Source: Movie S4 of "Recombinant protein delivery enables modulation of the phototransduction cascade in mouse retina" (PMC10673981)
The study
The authors test whether a recombinant protein, human GCAP1 (a calcium sensor that regulates retinal guanylate cyclase, GC1), can be delivered to cells either free in solution or packed in liposomes. They work in cultured cells first, then in mouse retina.

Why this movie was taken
It is part of the cell culture tests, using free protein without liposomes. Living HEK293 cells of a stable line (cGFP) make eGFP and human GC1 from the same promoter, so green marks the cytosol. Red is GCAP1 tagged with the far-red dye CF640R (100 µl of 104 µM added to the well). The medium was not replaced during imaging; the authors attribute diffuse red background in such recordings to its phenol red. Single-panel confocal view with green and red merged, one snapshot every 30 min for 6 h, starting immediately after the protein was added. Scale bar 50 µm.

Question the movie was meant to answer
Where is the red-labelled free protein relative to the green cells, and does this change over 6 h?

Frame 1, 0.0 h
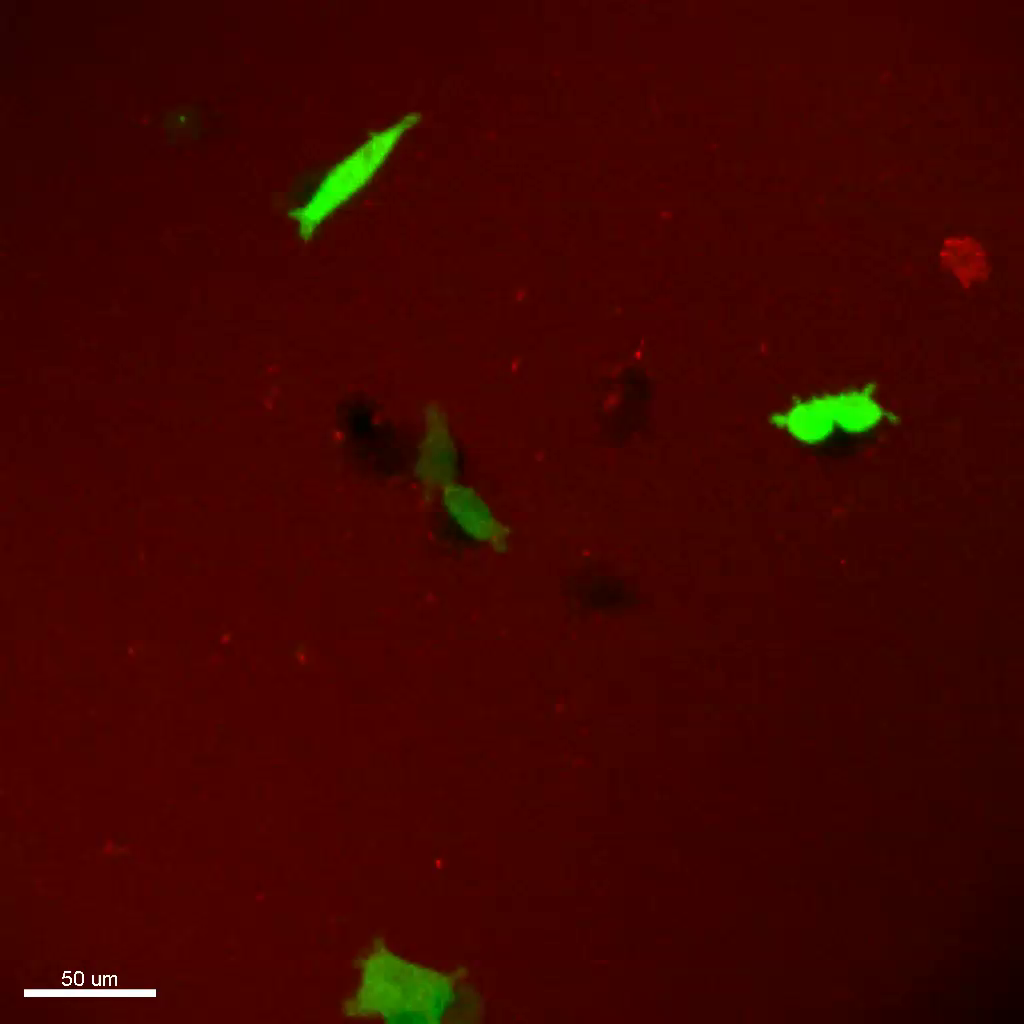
Each eGFP-filled HEK293 cell is a closed compartment whose plasma membrane separates its cytosol from GCAP1 in the medium. In photoreceptors, GCAP1 works inside the cell: it binds the cytosolic part of GC1, stimulating cGMP synthesis when calcium falls and restraining it when calcium rises [PMC9493048]. To reach GC1 here, the added protein must cross the membrane. A folded protein of about 23 kDa is unlikely to diffuse through, so the likely route is adsorption and endocytosis, and vesicles would still have to release it into the cytosol. The experiment asks whether this happens without liposomes.

At the start, the cells look intact, some spindle-shaped and others spread with short processes, and their eGFP levels vary widely. The far-red signal is mainly extracellular: a diffuse haze, attributed by the authors to phenol red though dissolved GCAP1 may add to it, plus sparse puncta that are probably small protein aggregates. Dark, cell-sized gaps, some beside eGFP cells, suggest that cell bodies exclude the haze. A few puncta touch one such gap, possibly as early surface binding. One strongly labelled body lacks eGFP and may be a dead, permeable cell or an aggregate. The eGFP cells exclude the haze too: taken apart from eGFP, the far-red signal over their bodies is only about 60-75% of that around them. Much of this remainder is probably haze above and below the cell, so it gives no sign of GCAP1 in the cytosol but could hide a weak one.

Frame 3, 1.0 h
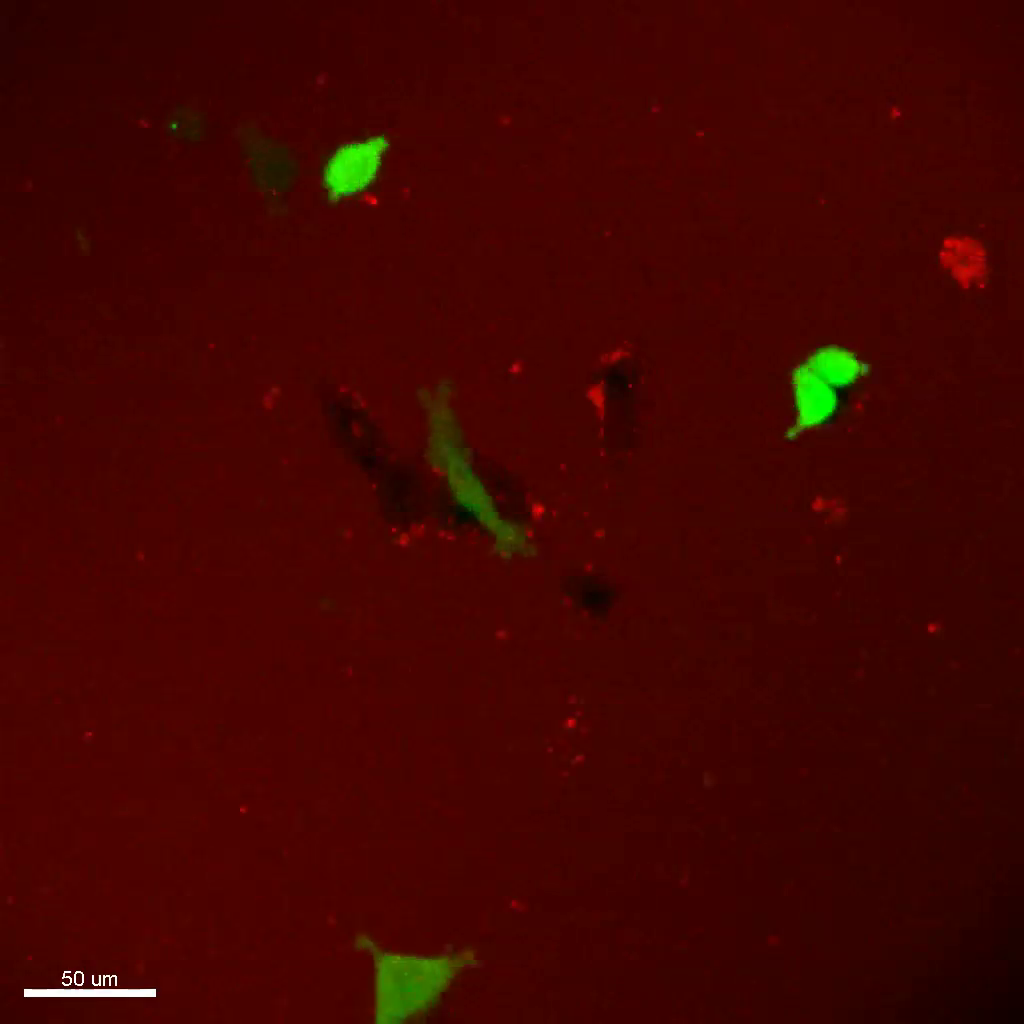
GCAP1 is collecting at cell borders, but the cells still show no clear filling of their cytosol. More and brighter puncta line the dark, cell-sized gaps and the dim eGFP cells near them. One gap has gained a compact labelled patch and a row of puncta along its flank. This fits protein or small aggregates sticking to the cell surface, perhaps with early endocytosis, but a merged single view cannot tell bound from internalised puncta. Puncta have also increased away from visible cells, so settling aggregates or a focus shift may contribute. The gaps stay dark inside, so their membranes still exclude the haze.

The cells are motile and look viable: the bright spindle cell shortens to a compact body, while the bright pair rounds up by 0.5 h, then puts out a process again. The strongly labelled eGFP-negative body brightens without moving, consistent with a dead cell or debris binding GCAP1.

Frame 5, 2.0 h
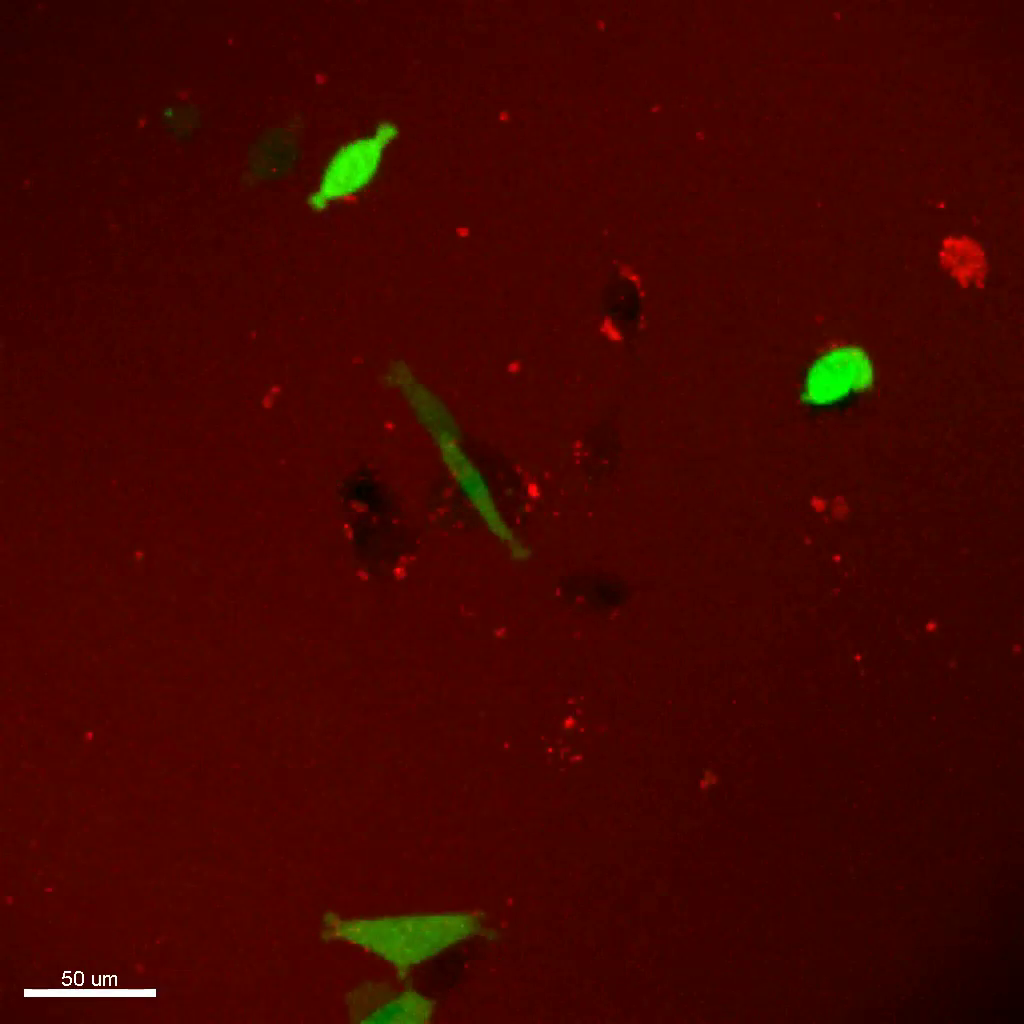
GCAP1 is now attached to or held inside some cells firmly enough to travel with them, though none fills its cytosol. The eGFP-negative cell flanked by labelled patches keeps its elongated shape until 1.5 h. By 2.0 h what is almost certainly the same cell has become compact and moved roughly 25 µm, and bright patches still sit at its two ends. Many puncta away from cells stay in place, as expected for aggregates stuck to the dish. This makes chance settling beside that cell less likely and favours membrane-bound protein or endosomes.

In the dark pair beside the dim spindle cell, puncta now overlap the silhouettes as well as their edges. That could be endocytosis, but puncta above or below the cell would look the same. The interiors otherwise stay dark, so there is no sign of release into the cytosol.

Among eGFP cells, the triangular one carries a few puncta at its process tips. The cells keep remodelling: the bright spindle cell re-extends both processes while the bright pair compacts.

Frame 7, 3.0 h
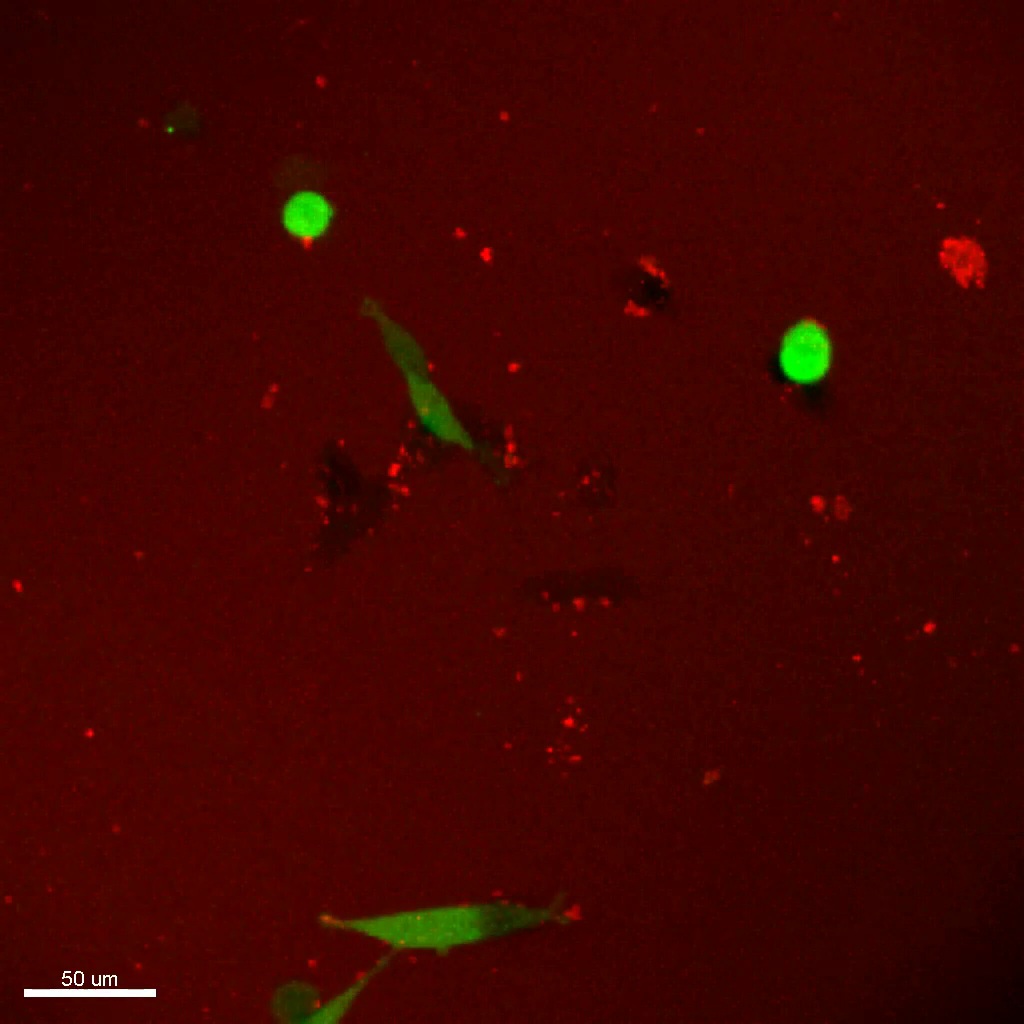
Cells of both kinds now carry GCAP1 with them as they move, but the protein still sits in puncta and patches and does not fill the cytosol. Between 2.5 and 3.0 h the bright spindle cell withdraws both processes, rounds up and shifts about 20 µm, with a GCAP1 punctum still at its edge. The bright pair has stacked: by 2.5 h its two bodies overlap in a single compact outline, which keeps a GCAP1 cap as it moves a short way. The eGFP-negative cell with patches at its ends also moves on with them, whereas the cluster of puncta on open dish stays put. This strengthens the case for firm surface binding or early endosomes. Puncta are now about five times as numerous as at the start, and roughly 40% of them lie within about 6 µm of a cell, a zone covering only about 8% of the field, so GCAP1 favours cells over bare dish.

The dark cell below the dim spindle cell has spread by 2.5 h, with a row of puncta along one border. A few orange spots overlap the dim spindle and formerly triangular cells; these could be endosomes, or puncta above or below them.

Rounding could precede mitosis, or reflect motility or stress; no division is visible. Dark interiors still exclude the haze, so cytosolic release remains unproven.

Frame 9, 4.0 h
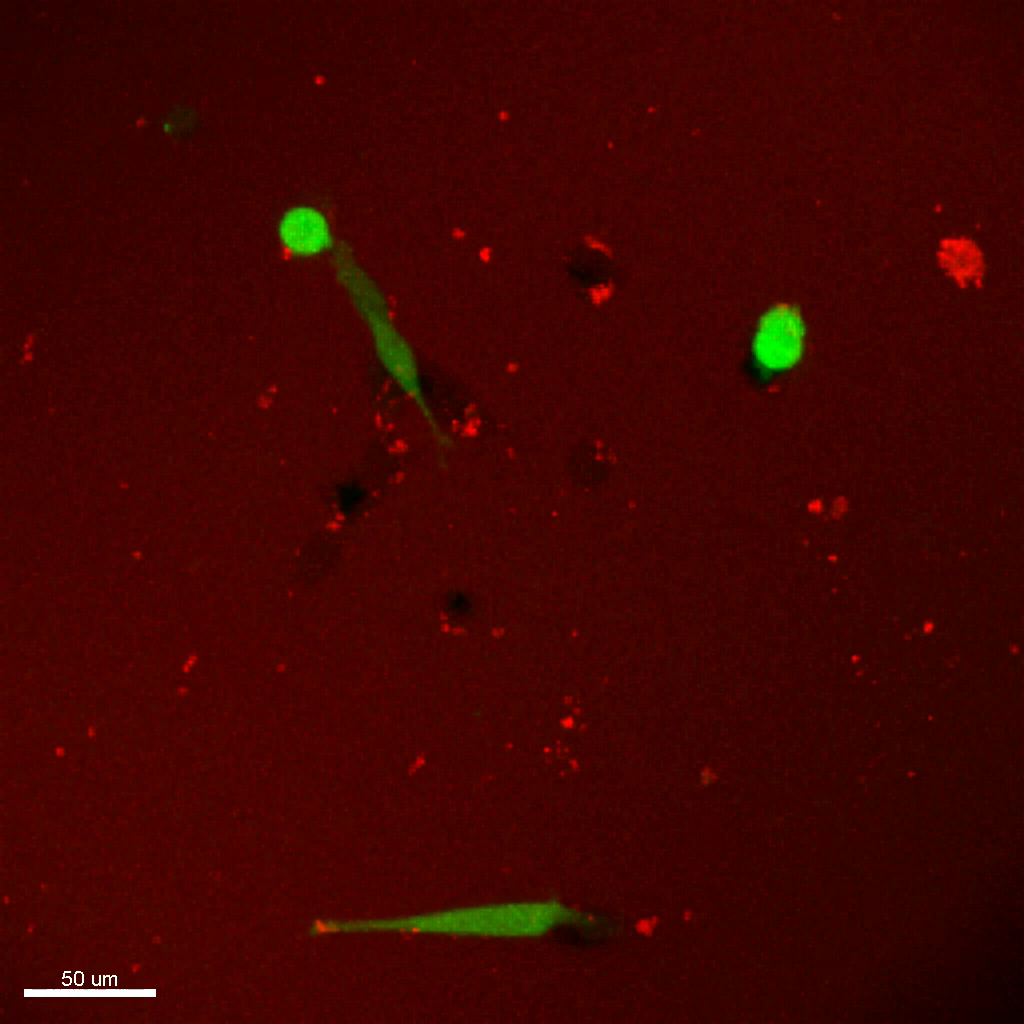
Several cells carry GCAP1 with them as they change shape, which fits stable surface attachment or endosomes, but none releases it visibly into the cytosol. The clearest case is the elongated eGFP-negative cell, which stays spread with its row of puncta until 3.5 h. By 4.0 h it has left that site and most of the row is gone too; a compact dark cell about 45 µm away, probably the same one, has puncta at its edge. The two-patch cell moves about 20 µm after 3.5 h and keeps both patches, while puncta on open dish barely move.

The bright round cell has stayed round since 3.0 h without dividing, with GCAP1 still at its margin. The bright stacked pair is briefly ragged at 3.5 h, through blebs or ruffles, and keeps labelled spots at the same end. The formerly triangular cell stretches a long process with GCAP1 at its tip.

The dark interiors still exclude the haze, so their membranes appear intact. Surface and endosomal protein remain indistinguishable, and GC1 access is unproven.

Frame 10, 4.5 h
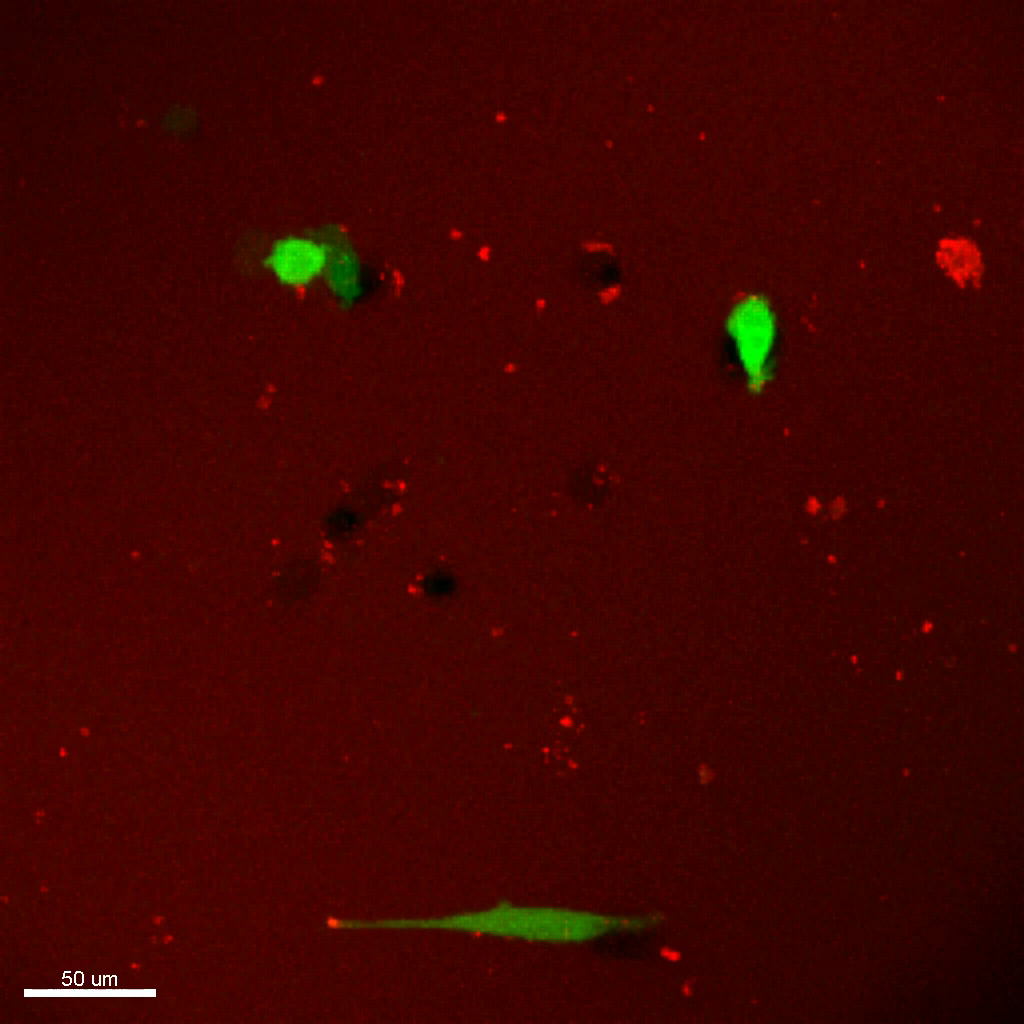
The dim spindle cell has pulled in its long body, and GCAP1 appears to have moved with the dark cell pressed against it. At 4.0 h the spindle spanned roughly 90 µm; by 4.5 h what is almost certainly the same cell is compact, about 35 µm long, beside the bright round cell. Its eGFP is about as bright per unit area as before, although its visible area has roughly halved. Contraction has therefore not visibly concentrated eGFP in this optical plane, and part of the cell probably lies above or below it or behind its bright neighbour. A dark profile still adjoins it, and the dense GCAP1 cluster has gone from its old site while a similar one sits about 60 µm away beside that profile. Cell adhesion and cortical contraction could move both cells together, though the 30 min gap leaves this identity probable.

The bright stacked pair puts out a short process, with GCAP1 at both ends, and the bright round cell becomes less round without dividing, making a prolonged mitotic arrest less likely. The two-patch cell keeps its patches, and puncta on open dish stay put. GCAP1 remains punctate and interiors exclude the haze, so cytosolic delivery is still not visible.

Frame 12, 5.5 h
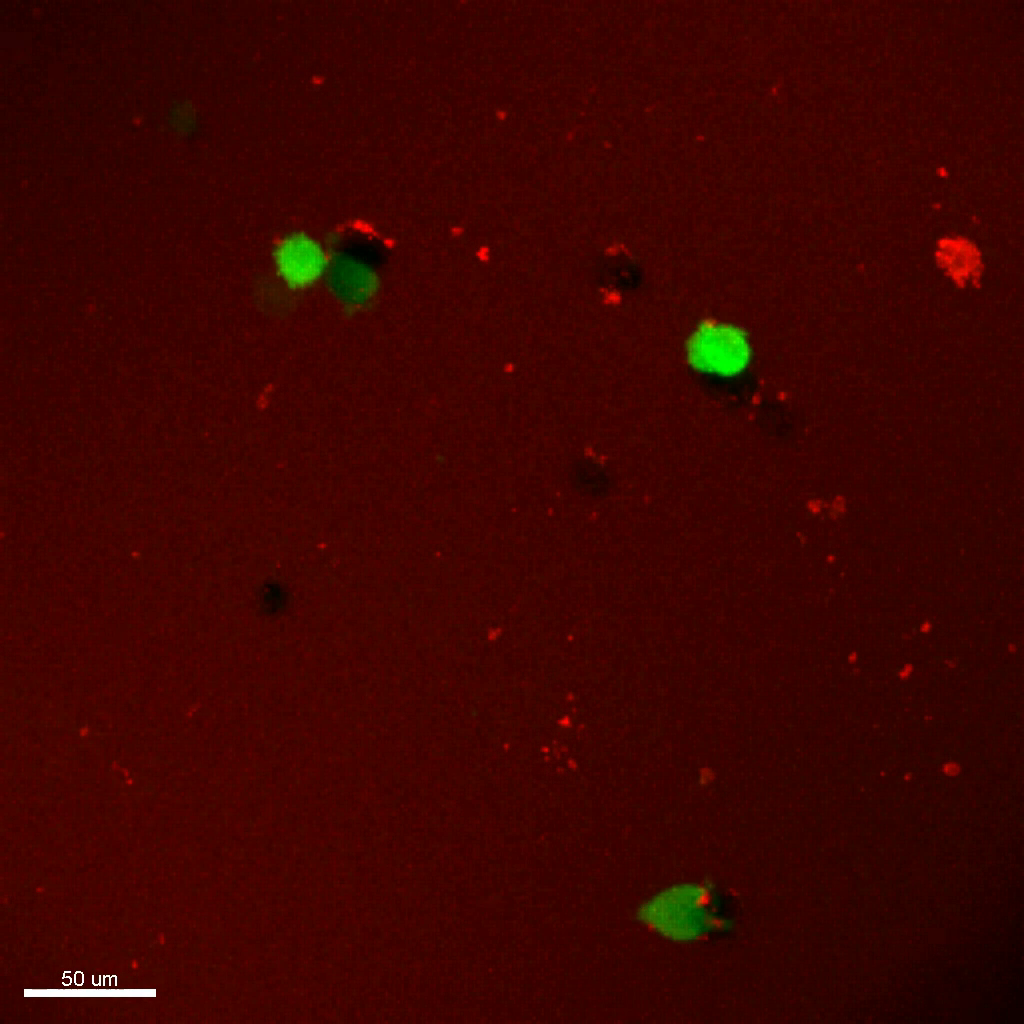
The formerly triangular cell lets go at its long process and snaps toward its opposite end. It stays stretched to about 125 µm until 5.0 h, but by then the GCAP1 patch from the process tip has slid about 20 µm along the dish toward the body, leaving a thin, faint process beyond it. Retraction of the tip, cortical flow or endosome transport could do this. By 5.5 h the cell is a teardrop about 35 µm long, its body shifted some 50 µm, probably through adhesion release and actomyosin contraction. No GCAP1 stays at the old tip; clusters lie where the cell meets a dark neighbour, and may belong to either cell.

Beside the bright round cell, the dark partner swings around the former dim spindle with its GCAP1 arc still facing outward, so the arc belongs to the dark cell. The bright stacked pair rounds up, keeping a GCAP1 spot.

The two-patch cell keeps both patches, though smaller than at 5.0 h, and again shows a few faint spots over its interior, as at earlier times: endosomes, or puncta above or below. No cytosol fills with GCAP1. Three dark profiles seen in the central area at 4.5 h have gone from view there, through migration or by leaving the focal plane.

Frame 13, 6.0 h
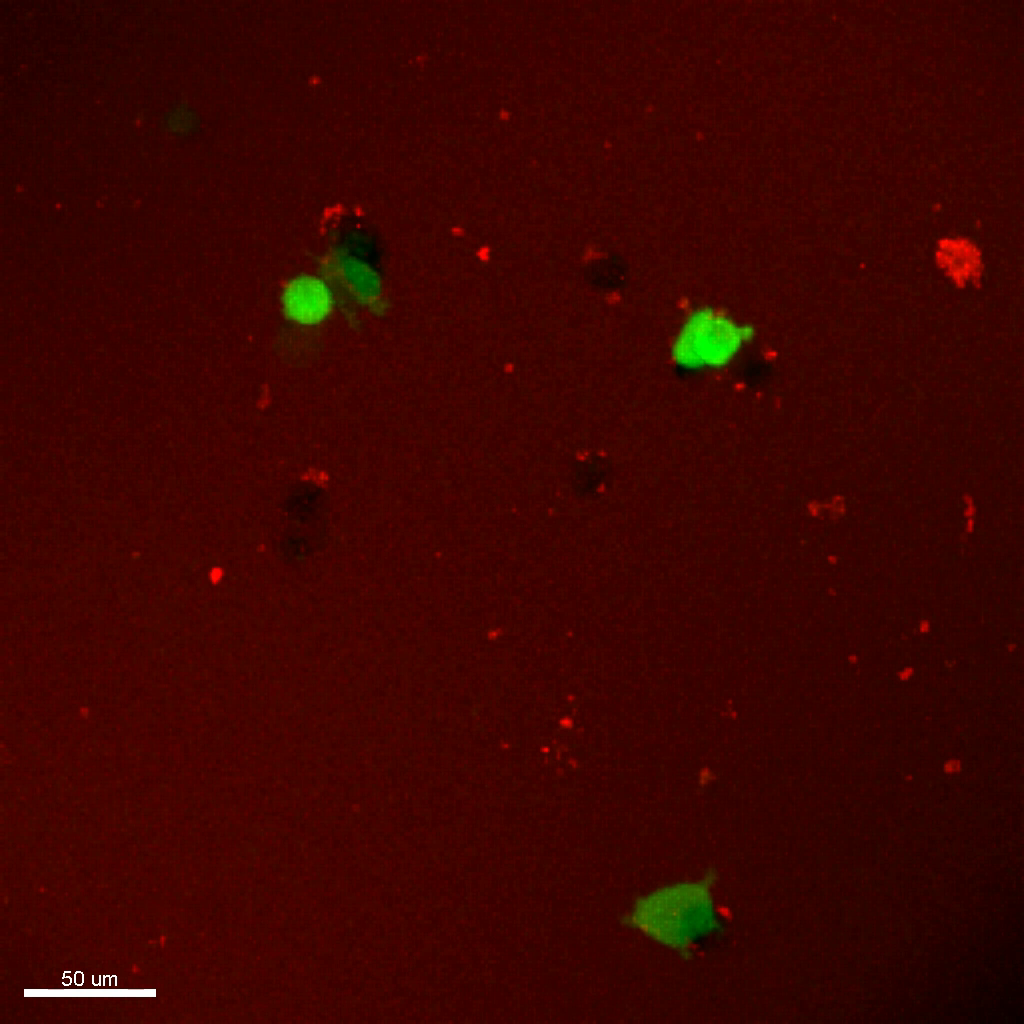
By 6 h GCAP1 has become a cell-associated protein, but not visibly a cytosolic one: it remains in puncta and patches at cell borders, and interiors still exclude the haze. Far-red signal over the eGFP cells stays below that around them, so even there no filling has built up.

Two contracted cells begin to respread, so their rounding was reversible and most cells look viable. The formerly triangular cell extends several short points, and the puncta that overlapped it now lie mainly beside its dark neighbour, so some probably belonged to that neighbour or to the contact. The former dim spindle flattens into a thin lamella around a thicker, probably nuclear, region, while its dark partner keeps GCAP1 at its far end. The bright round cell moves about 15 µm and stays round.

The bright pair slides partly apart, showing its two overlapping bodies again; no division is needed to explain them. The two-patch cell keeps only small, weaker patches, through loss of protein or a change of plane. Two joined dark profiles are back in view near where such cells stood at 5.0 h, with a GCAP1 cluster at one end; if they are the same cells, they kept their protein while out of view.

Binding or endosomal uptake both fit; access to GC1 would need optical sections or a cGMP assay.

